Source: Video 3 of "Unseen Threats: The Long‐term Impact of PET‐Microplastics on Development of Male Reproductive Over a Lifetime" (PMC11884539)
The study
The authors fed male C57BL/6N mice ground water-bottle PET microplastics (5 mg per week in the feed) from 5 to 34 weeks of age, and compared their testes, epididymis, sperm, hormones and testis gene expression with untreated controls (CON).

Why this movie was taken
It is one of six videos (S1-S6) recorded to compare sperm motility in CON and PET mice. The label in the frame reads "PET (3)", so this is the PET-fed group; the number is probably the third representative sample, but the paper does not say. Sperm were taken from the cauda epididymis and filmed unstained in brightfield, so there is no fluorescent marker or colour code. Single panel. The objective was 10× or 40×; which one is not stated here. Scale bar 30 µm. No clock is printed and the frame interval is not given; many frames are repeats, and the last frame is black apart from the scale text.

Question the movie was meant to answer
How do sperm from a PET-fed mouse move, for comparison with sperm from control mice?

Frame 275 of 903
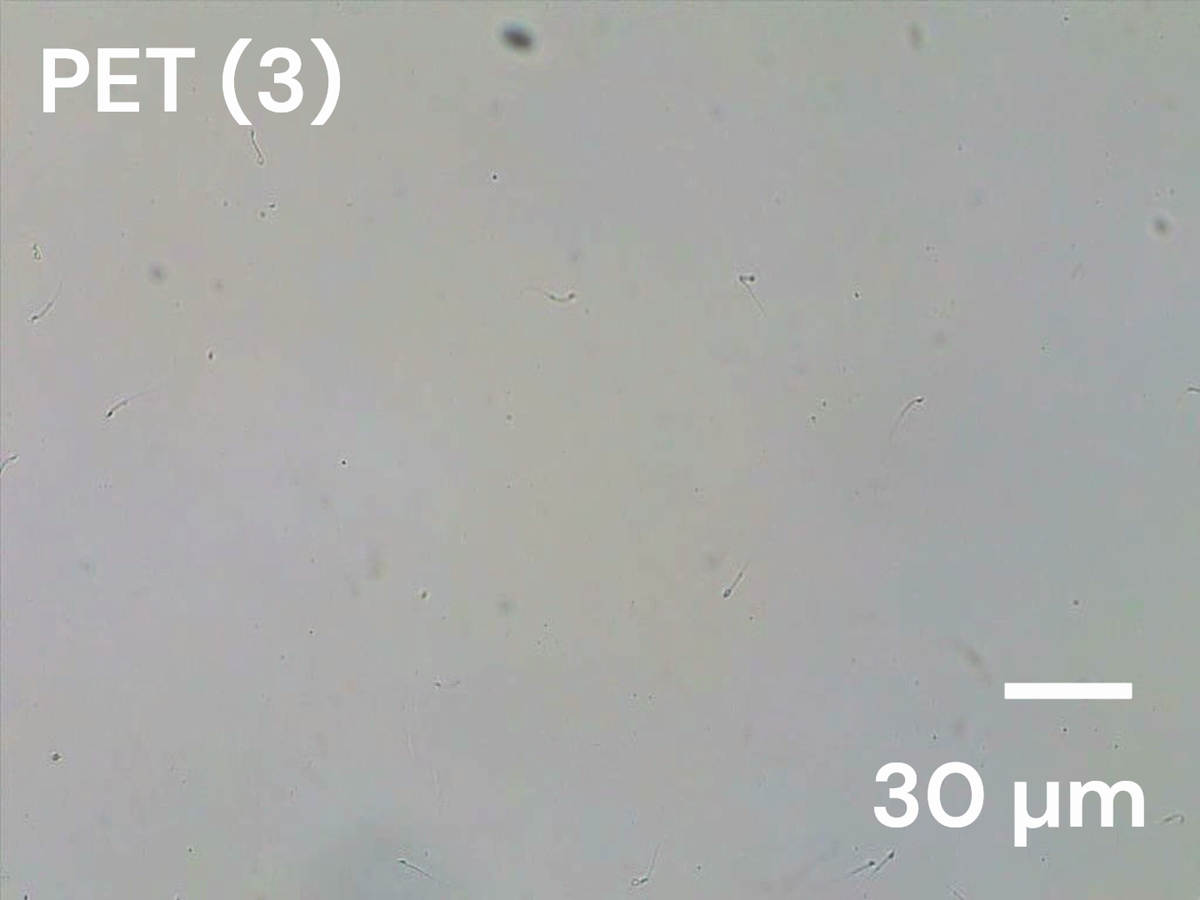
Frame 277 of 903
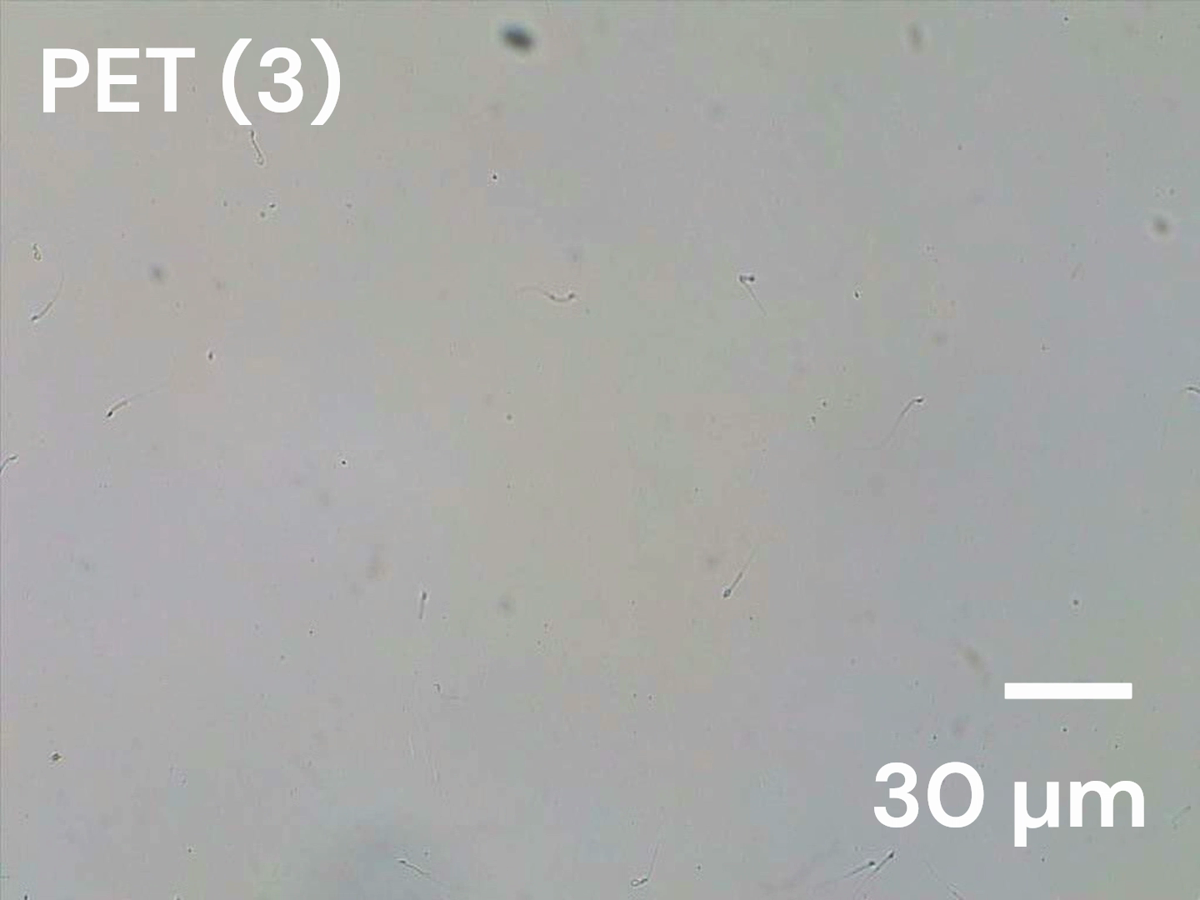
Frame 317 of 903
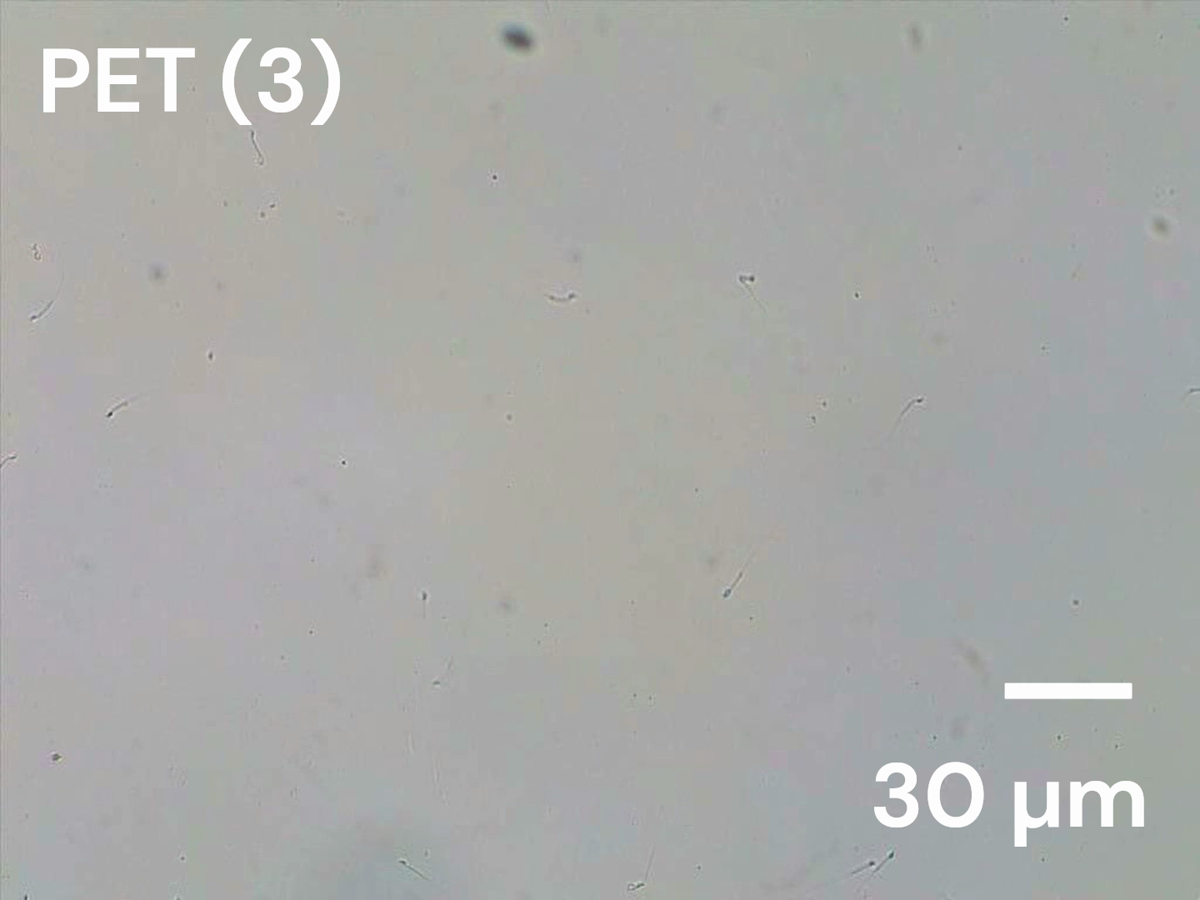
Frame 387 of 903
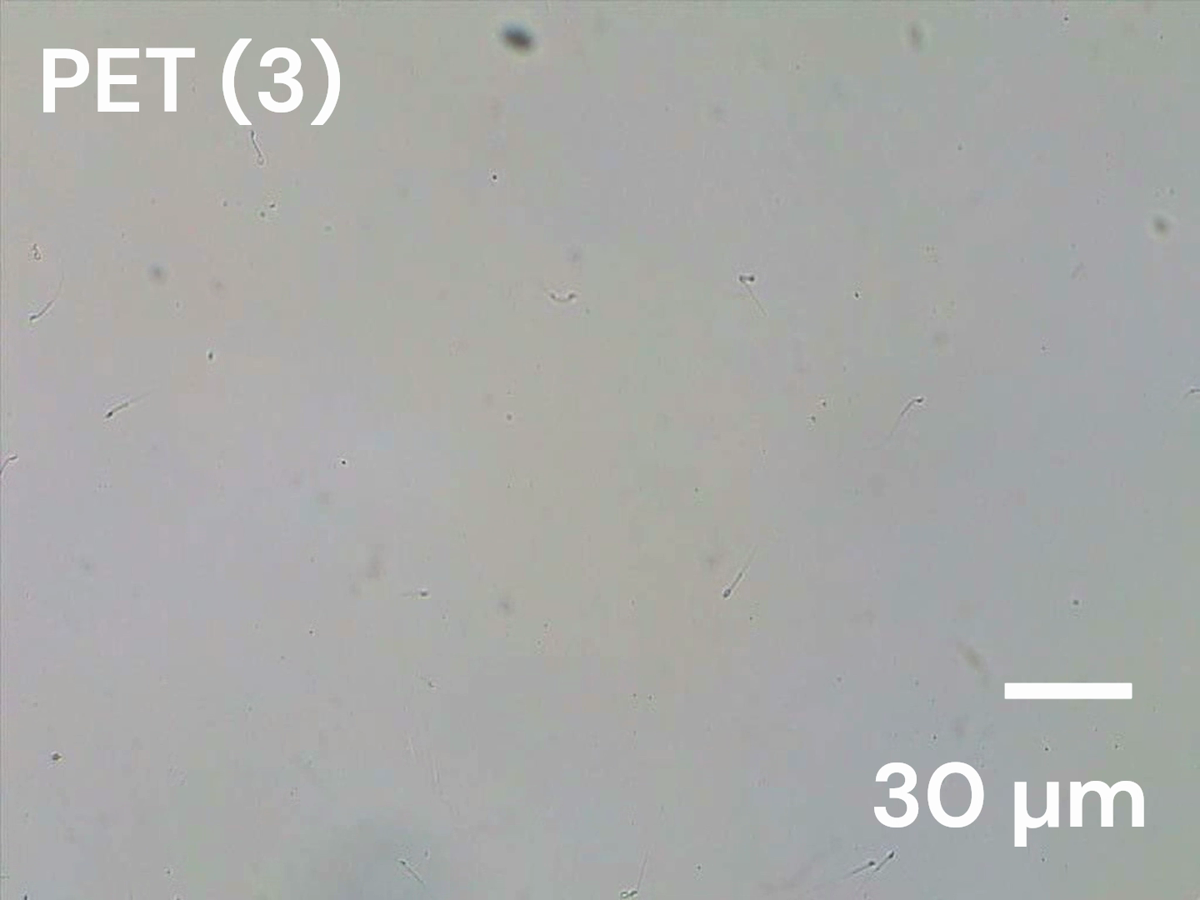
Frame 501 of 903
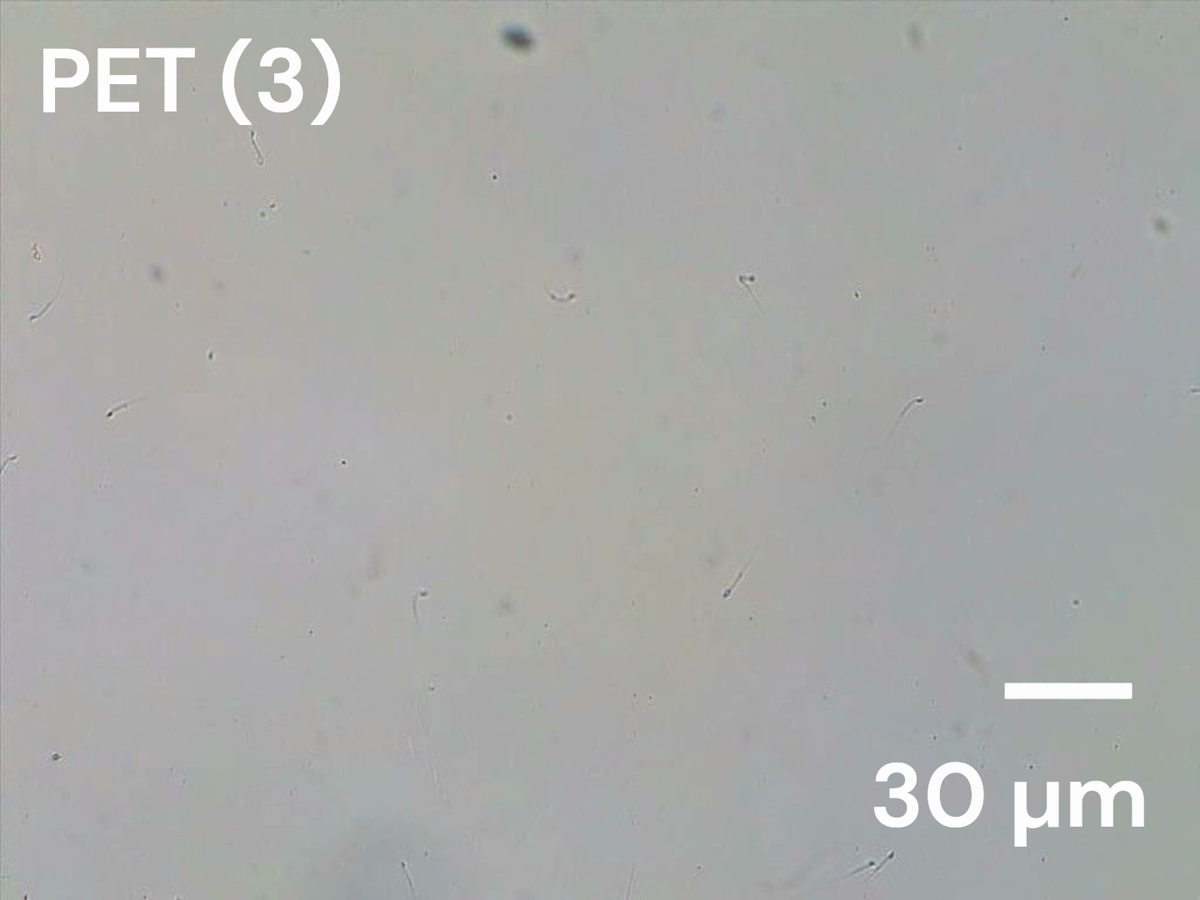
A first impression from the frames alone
A sperm that looked inert for about 270 frames makes separate bend reversals, each returning to the same arch. Seen: the cell holds an arch until about frame 271, then throws an S-shaped reversed bend at about 283-295, 343-367, 679-695 and 799-831, with a smaller flattening near 551. Inference: the arch is a resting state of a flagellum that fires intermittently, so a still sperm here need not be dead. This matters for the question, because a short recording would count the cell as immotile. Possible causes are marginal ATP, fluctuating calcium or cAMP, or a flagellum stuck along its length that only sometimes breaks free.

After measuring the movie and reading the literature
Still sperm that bend only occasionally
One mouse sperm at the edge of the picture holds its tail in a fixed curve for about 270 frames and then throws four separate slow tail bends, so at least this one motionless-looking sperm is almost certainly alive.

Limits first: the index cell's head is probably off frame, the frame interval is unknown, no cause can be tested here, and a PET effect cannot be tested because the three control files are one recording.

The observation holds for one cell. For 271 frames its visible tail keeps one arch, its position varying by under half a pixel. Four large reversals follow, with cores at frames 287-297, 357-363, 681-693 and 807-831, plain in the raw frames as an S-shaped tail. Two details fail. Nothing distinct happens at 551. And the gaps are not motionless: from 375 to 675 the arch slowly flattens with small twitches, so return to "the same arch" is good early and approximate later.

A roll or focus change was the reader's own refuting case. In 4 of 4 events the distal part peaks and falls later than the proximal part, with a best lag of 4-6 frames. The rise itself is nearly simultaneous, at most one kept frame apart, which weakens the wave argument but does not undo the later order. Five still cells and two debris spots do not change. Two event edges lie near codec refreshes, yet the shape starts changing before both.

Repeating the search with a detector that does find the index cell turned up a second case, which I had first missed. A PET(2) sperm, head in view and fixed, hooks at 39-55, straightens at 487-503 and hooks again at 533-559, otherwise nearly still. A PET(1) cell twitches and then hooks once without returning. Among 45 elongated objects in the control recording none was seen to do this, but that film is defocused, and the check was sparse. So the behaviour is not a one-off, and nothing ties it to PET.

The best reading is a live, weak, probably stuck sperm that bends intermittently. That it is active is well supported; that it is stuck, and why it rests, are inferences. A short recording would probably score this one cell immotile.

The source paper says only that movement decreased, citing the videos. Figures 4 and 5, the graphical abstract and the whole supplement show no motility measurement. The kind of behaviour is published: human "type 4" sperm arrest in a J shape for up to 20 s with brief bursts. What is left as new is a mouse example with single ordered reversals in one cell.

The side result matters more: CON(1), CON(2) and CON(3) match frame for frame, so the control arm of the video comparison is one field.

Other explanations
1. A push by something beyond the right edge, about 8%. For: the head and surroundings on that side are not seen, and the half-rise is nearly simultaneous along the visible stretch. Against: later distal peak and fall in 4 of 4, nothing arriving inside the frame, and a similar switch in a cell with its head in view.
2. Whole-cell roll, about 3%. Against: a roll turns one arch into its mirror image and gives no S shape with a delayed distal part.
3. Codec artefact, about 1%. For: two event edges lie near refreshes. Against: the change begins before both, and two events have none nearby.
4. Focus, drift or flow, under 1%. Against: five still cells and two debris spots unchanged.
5. Effect of PET: not tested. Index kind 1 of 15 elongated objects in PET(3), 1 of 18 in PET(2), a partial 1 of 21 in PET(1), 0 of 45 in CON (objects, not verified cells); the one control recording is defocused.

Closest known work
PMC6736438 (opened), nearest: human sperm "type 4" behaviour, midpiece and anterior flagellum arrested in a J shape or coil, with 100-500 ms bursts of activity, virtually immobile for up to 20 s; likened to the freeze and freeze-flex cells of Burkman 1984. Same: held curve, long immobility, isolated movements. Differs: human, capacitated, free-swimming cells; here mouse cauda sperm, index cell in a shallower arch with single slow reversals. The PET(2) hooked cell is closer still to the published form. Left as new: only the mouse example and the ordered single reversals in one cell.
PMC8812456 (opened): calcium oscillation with behaviour switching in swimming human sperm.
PMC4354980 (opened): mouse sperm, episodic rolling and tethering, not arrest with isolated bends.
PMC4440731 (opened): mouse sperm adhering to glass, few epididymal ones (6.9%); this weakens a simple sticking account, though that medium contained BSA.
PMC4448887 (opened): adhered human sperm, multiple-frequency beating after 4-aminopyridine.

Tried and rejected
First scan missed the index cell, so its zeros were discarded. The second scan finds it, and also found the PET(2) cell; the earlier statement that PET(2) had no case was wrong. Cell C at 203-231: a swimmer passing over it. CON candidates: 8 flagged, none seen to reverse a bend; they drift, refocus or are passed by swimmers. PET(1) (965,137): flagged, no large bend seen in the sparse montage. Frame rate from repeated frames: not recoverable, so no times in seconds. Group comparison abandoned: one control recording.

